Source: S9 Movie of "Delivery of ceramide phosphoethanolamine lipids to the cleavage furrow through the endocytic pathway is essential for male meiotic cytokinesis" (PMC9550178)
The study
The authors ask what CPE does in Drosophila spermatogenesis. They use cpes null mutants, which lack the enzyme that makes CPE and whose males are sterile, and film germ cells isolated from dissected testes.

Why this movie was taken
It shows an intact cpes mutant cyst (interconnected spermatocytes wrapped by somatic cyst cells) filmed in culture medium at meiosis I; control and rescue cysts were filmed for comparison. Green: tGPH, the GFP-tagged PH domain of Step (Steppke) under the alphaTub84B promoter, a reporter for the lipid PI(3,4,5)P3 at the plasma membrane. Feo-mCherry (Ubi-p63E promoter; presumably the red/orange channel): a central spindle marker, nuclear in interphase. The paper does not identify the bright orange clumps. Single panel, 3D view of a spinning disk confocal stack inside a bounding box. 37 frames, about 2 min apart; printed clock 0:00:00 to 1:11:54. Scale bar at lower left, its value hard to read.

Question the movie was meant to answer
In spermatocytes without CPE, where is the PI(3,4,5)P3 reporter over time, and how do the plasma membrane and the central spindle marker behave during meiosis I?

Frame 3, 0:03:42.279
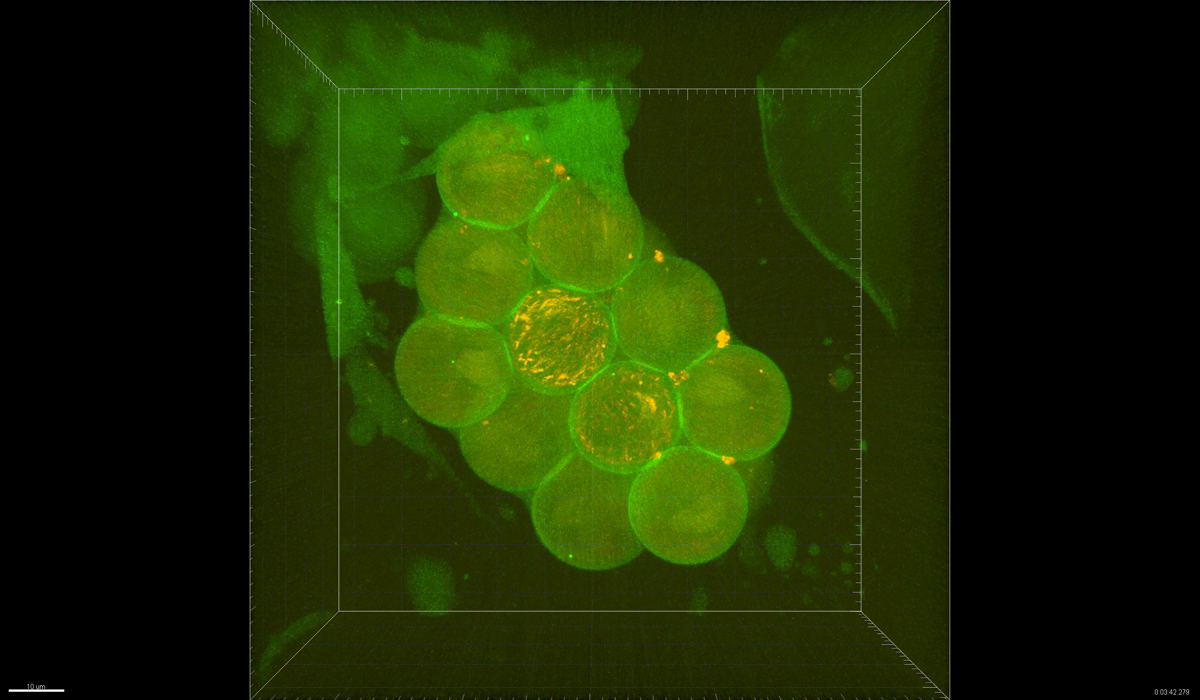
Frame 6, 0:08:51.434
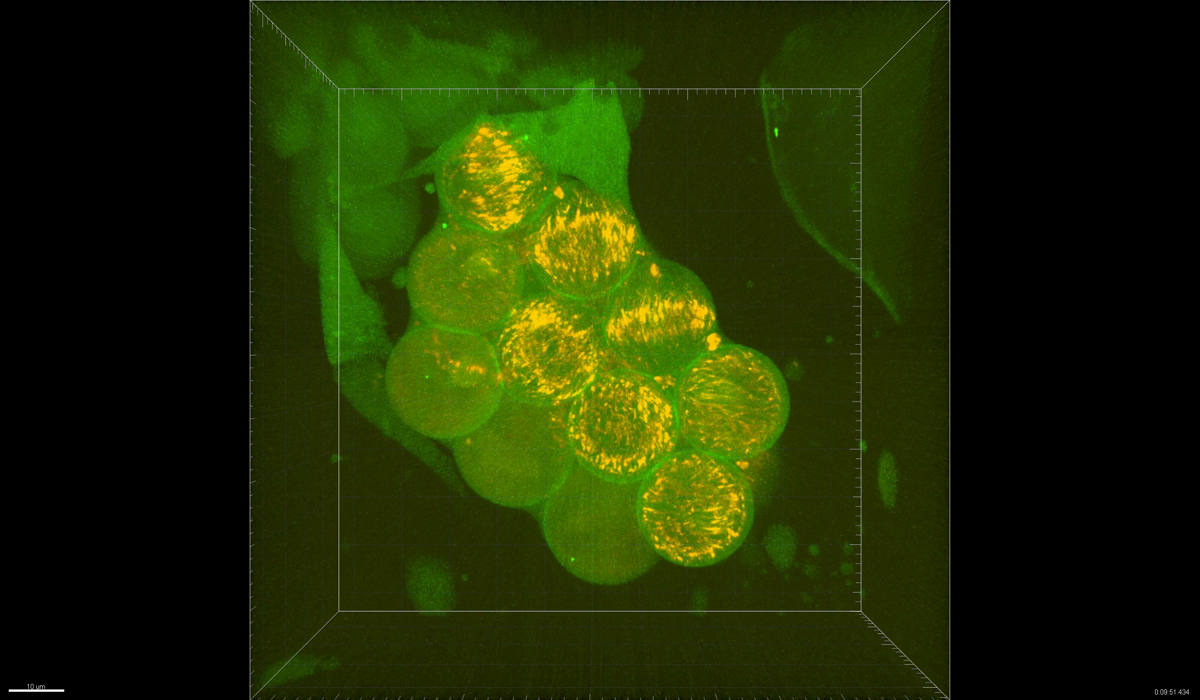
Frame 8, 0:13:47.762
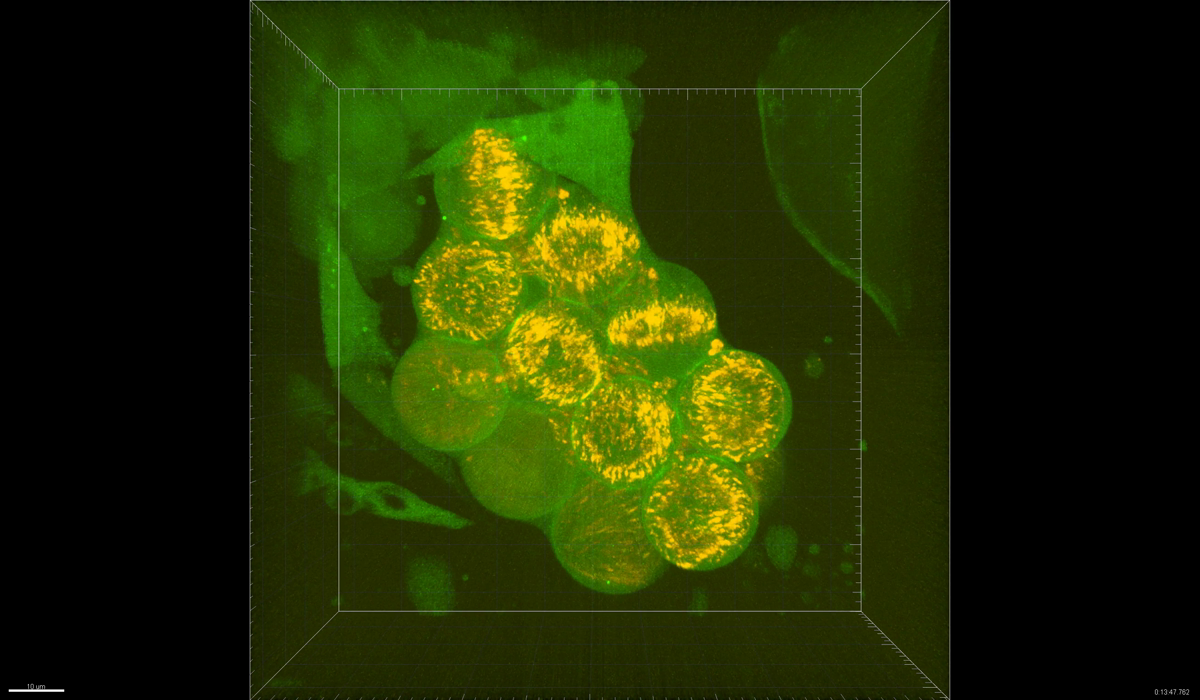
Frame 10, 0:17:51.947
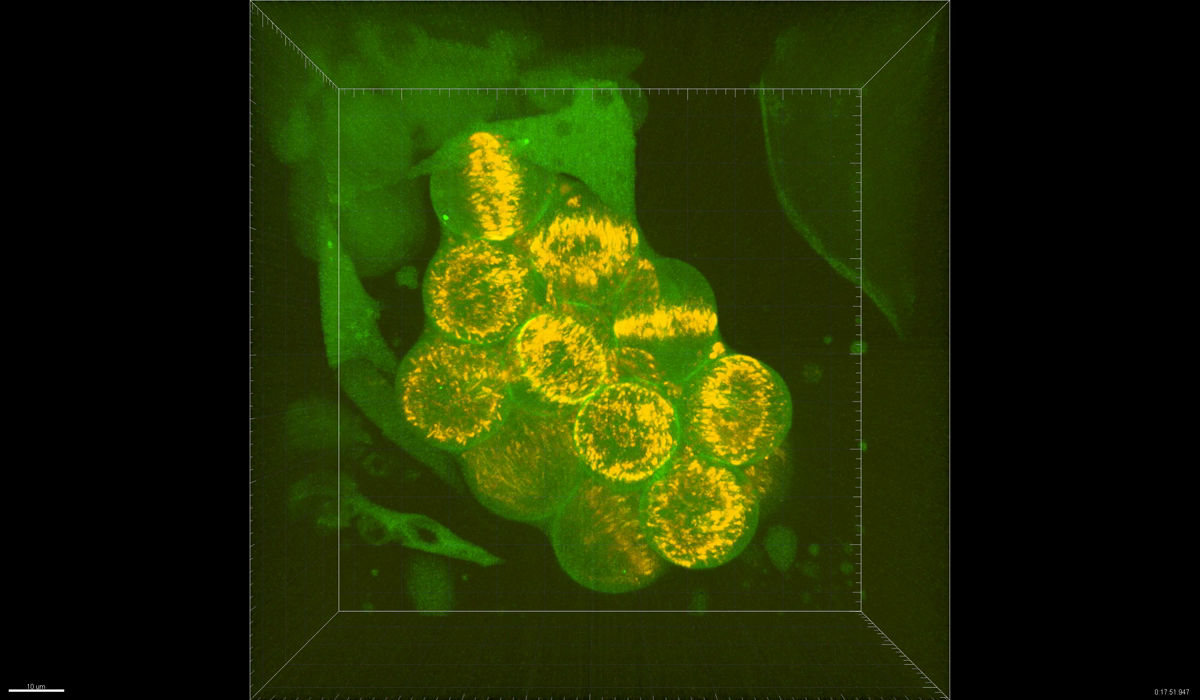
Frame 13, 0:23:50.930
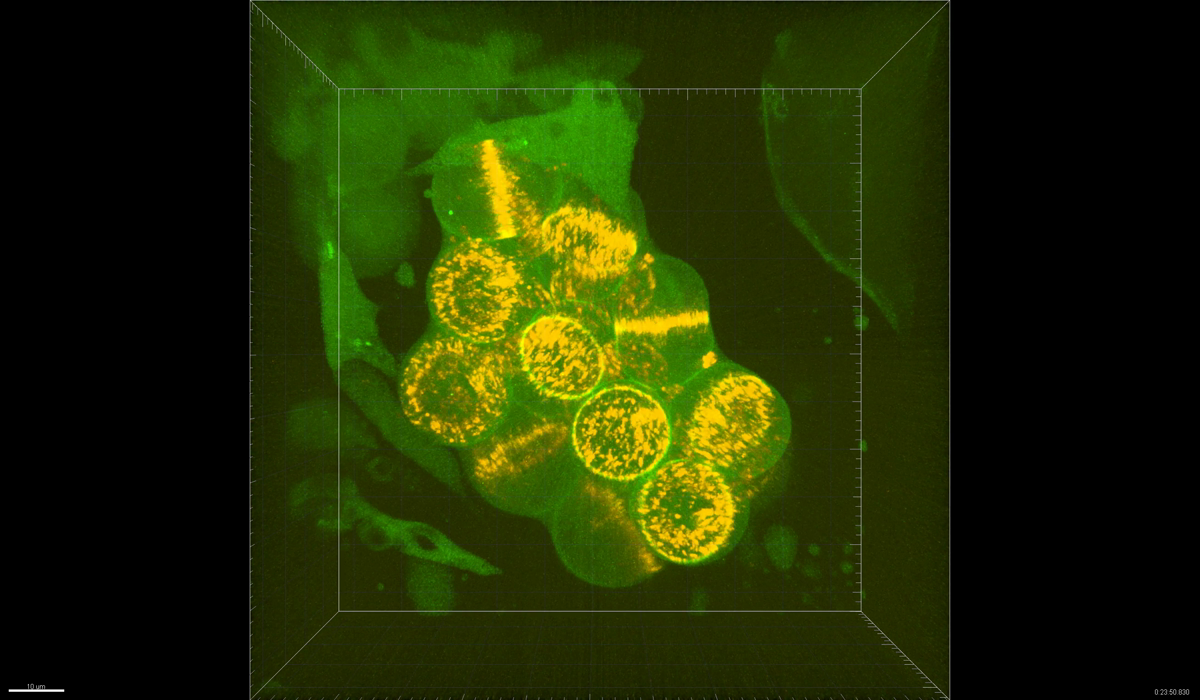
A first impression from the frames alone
Furrow failure follows a clock that each cell starts at its own Feo onset. Seen: the upper central cell gains Feo streaks at about 2 min and its ring reopens from about 37:52. The lowest ring cell gains Feo at about 7 min and reopens after 41:52. The flank cells gain Feo at about 12 to 18 min and reopen between about 48 and 56 min. Onsets differ by about 15 min, but each cell regresses roughly 34 to 40 min after its own onset. Neighbours sharing the same medium and light dose narrow and reopen at the same moment, which argues against a cyst-wide insult. Inference: without CPE the furrow is held only while a temporary mitotic-exit state lasts. A furrow too slow to reach a stable bridge by then is lost.

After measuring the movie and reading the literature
Failing furrows reopen at similar cell age
In fly sperm-forming cells lacking one membrane lipid, 6 of 6 measurable cells in one cyst reopened their half-made division furrow 33 to 39 minutes after that cell's own mid-spindle marker appeared, in order of starting and not all together; why they reopen was not tested.

Cells of one cyst enter anaphase a few minutes apart, which makes a natural test. If furrows fail because something happens to the cyst, they should reopen together; if each follows its own schedule, the stagger should persist.

It persists. In 6 of 6 cells whose ring faces the viewer, Feo streaks appear between 3 and 16 min and rings reopen between 36 and 54.5 min, in the same order. The delay is 36.6 min, SD 2.1, against 7.0 for clock time; shuffled pairings rarely match this (p=0.0014). Neighbours in the same medium and light do opposite things at one moment, so the first reader's phrase 'at the same moment' is wrong although the main observation holds.

It is not an exact clock. Later cells hold on longer (slope 1.34; lag on onset p=0.03) and get narrower, so an effect of width or position remains possible. Reopening times are semi-manual. Feo loss in eight cells follows onset more loosely (r=0.75).

A second mutant cyst, S3, agrees in 4 of 4 cells followed by eye: onsets 5 to 32 min, reopening 44 to 72 min, lags 29 to 40. The third, S6, could not be scored, though Feo again fades cell by cell. Reopening was not seen in three control or rescue movies.

The cause is untested. Feo had begun to fall before reopening in 6 of 6 rings, which fits a furrow held only while the exit state lasts. It fits equally a ring short of membrane that lets go after a fixed time of pulling, since both start at anaphase. I looked for a normal-length window by comparing Feo lifetimes: 43.5 min in S9, 46.5 in control S8, 37.5 in control S2. The controls differ from each other more than from the mutant. So I cannot say whether disassembly is premature, as the paper states, or on time.

Most of this is in print in another form. Fig 4C shows mutant diameter falling to about 13 um at 24 min and recovering by 40 with small error bars. S7 Fig has fixed stages only. Sar1-depleted spermatocytes stop at 31 min and revert by 47; exocyst mutants regress too. What is left as new is narrow: within a cyst, failure is ordered by each cell's own age and not by clock time.

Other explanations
1) Cyst-wide insult (light, medium): against, reopening spans 18 min in S9 and 28 min in S3, in onset order (10 of 10 cells). About 5%.
2) Mechanical failure of fixed duration: a ring short of membrane or anchoring lets go after about 30 min of pulling. For: the dominant first defect in Fig 4B is ring/central-spindle detachment, with ring/membrane detachment a minor class. Timing cannot separate it from a deadline. About 45%.
3) Width trigger: against, widths at turn-around run 78 to 57 px; but width, onset and lag co-vary (r=-0.72, p=0.11, n=6), so not excluded. About 15%.
4) Premature spindle disassembly (paper's wording): Feo lifetime S9 43.5 +/- 2.8 (8 cells), control S8 with the same reporter 46.5 +/- 2.3 (6 cells, onsets near movie start; p=0.11), control S2 37.5 +/- 1.4 (9 cells; p=0.001). The two controls differ from each other (p=0.002) by more than either differs from S9, so movies cannot settle it: neither premature nor normal is shown.
5) Bleaching of Feo: unlikely; loss is staggered by cell and S8 nuclei stay bright. In S6 a late cell at lower left (Feo from about 28-32 min) is still bright at 54 min when early cells have faded.

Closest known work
Nearest opened: PMC11050551 (COPII/Sar1 knockdown in fly spermatocytes, passages): ingression stops midway at 31 min and the membrane is back by 47 min; regression at about the time the ring leaves the membrane. Same course; different gene; no per-cell timing within a cyst in the passages read.
PMC9550178 (source, opened): same mutant, averaged V-shaped curve.
PMC4631508 (exocyst onr/fun, passages): minimal constriction, regression and ring rupture; lists other trafficking mutants with early regression.
PMC5303273 (Rab1, opened, my search words gave no match) and PMC4006750 (GOLPH3, abstract only): related. A limited cytokinesis-competent period ('C-phase') is recalled knowledge, not opened.
Left as new: only the within-cyst comparison of own age with clock time (6 + 4 cells).

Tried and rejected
Free ellipse tracking jumped to the cell outline; anchored rerun still failed in some frames, set by eye. First control script crashed; replaced by manual ROIs. From it I dropped S9 cells I and J (bad onsets) and S8 cells b and g (left the ROI; apparent lifetimes 31.1 and 35.6 min, the shortest; keeping them gives S8 43.2 +/- 6.5). Side-on S9 cells A, B, C, F and deep cell K have no usable ring. S6 ring timing tried and abandoned. Withdrawn from the earlier draft: that the movies challenge 'premature' disassembly.

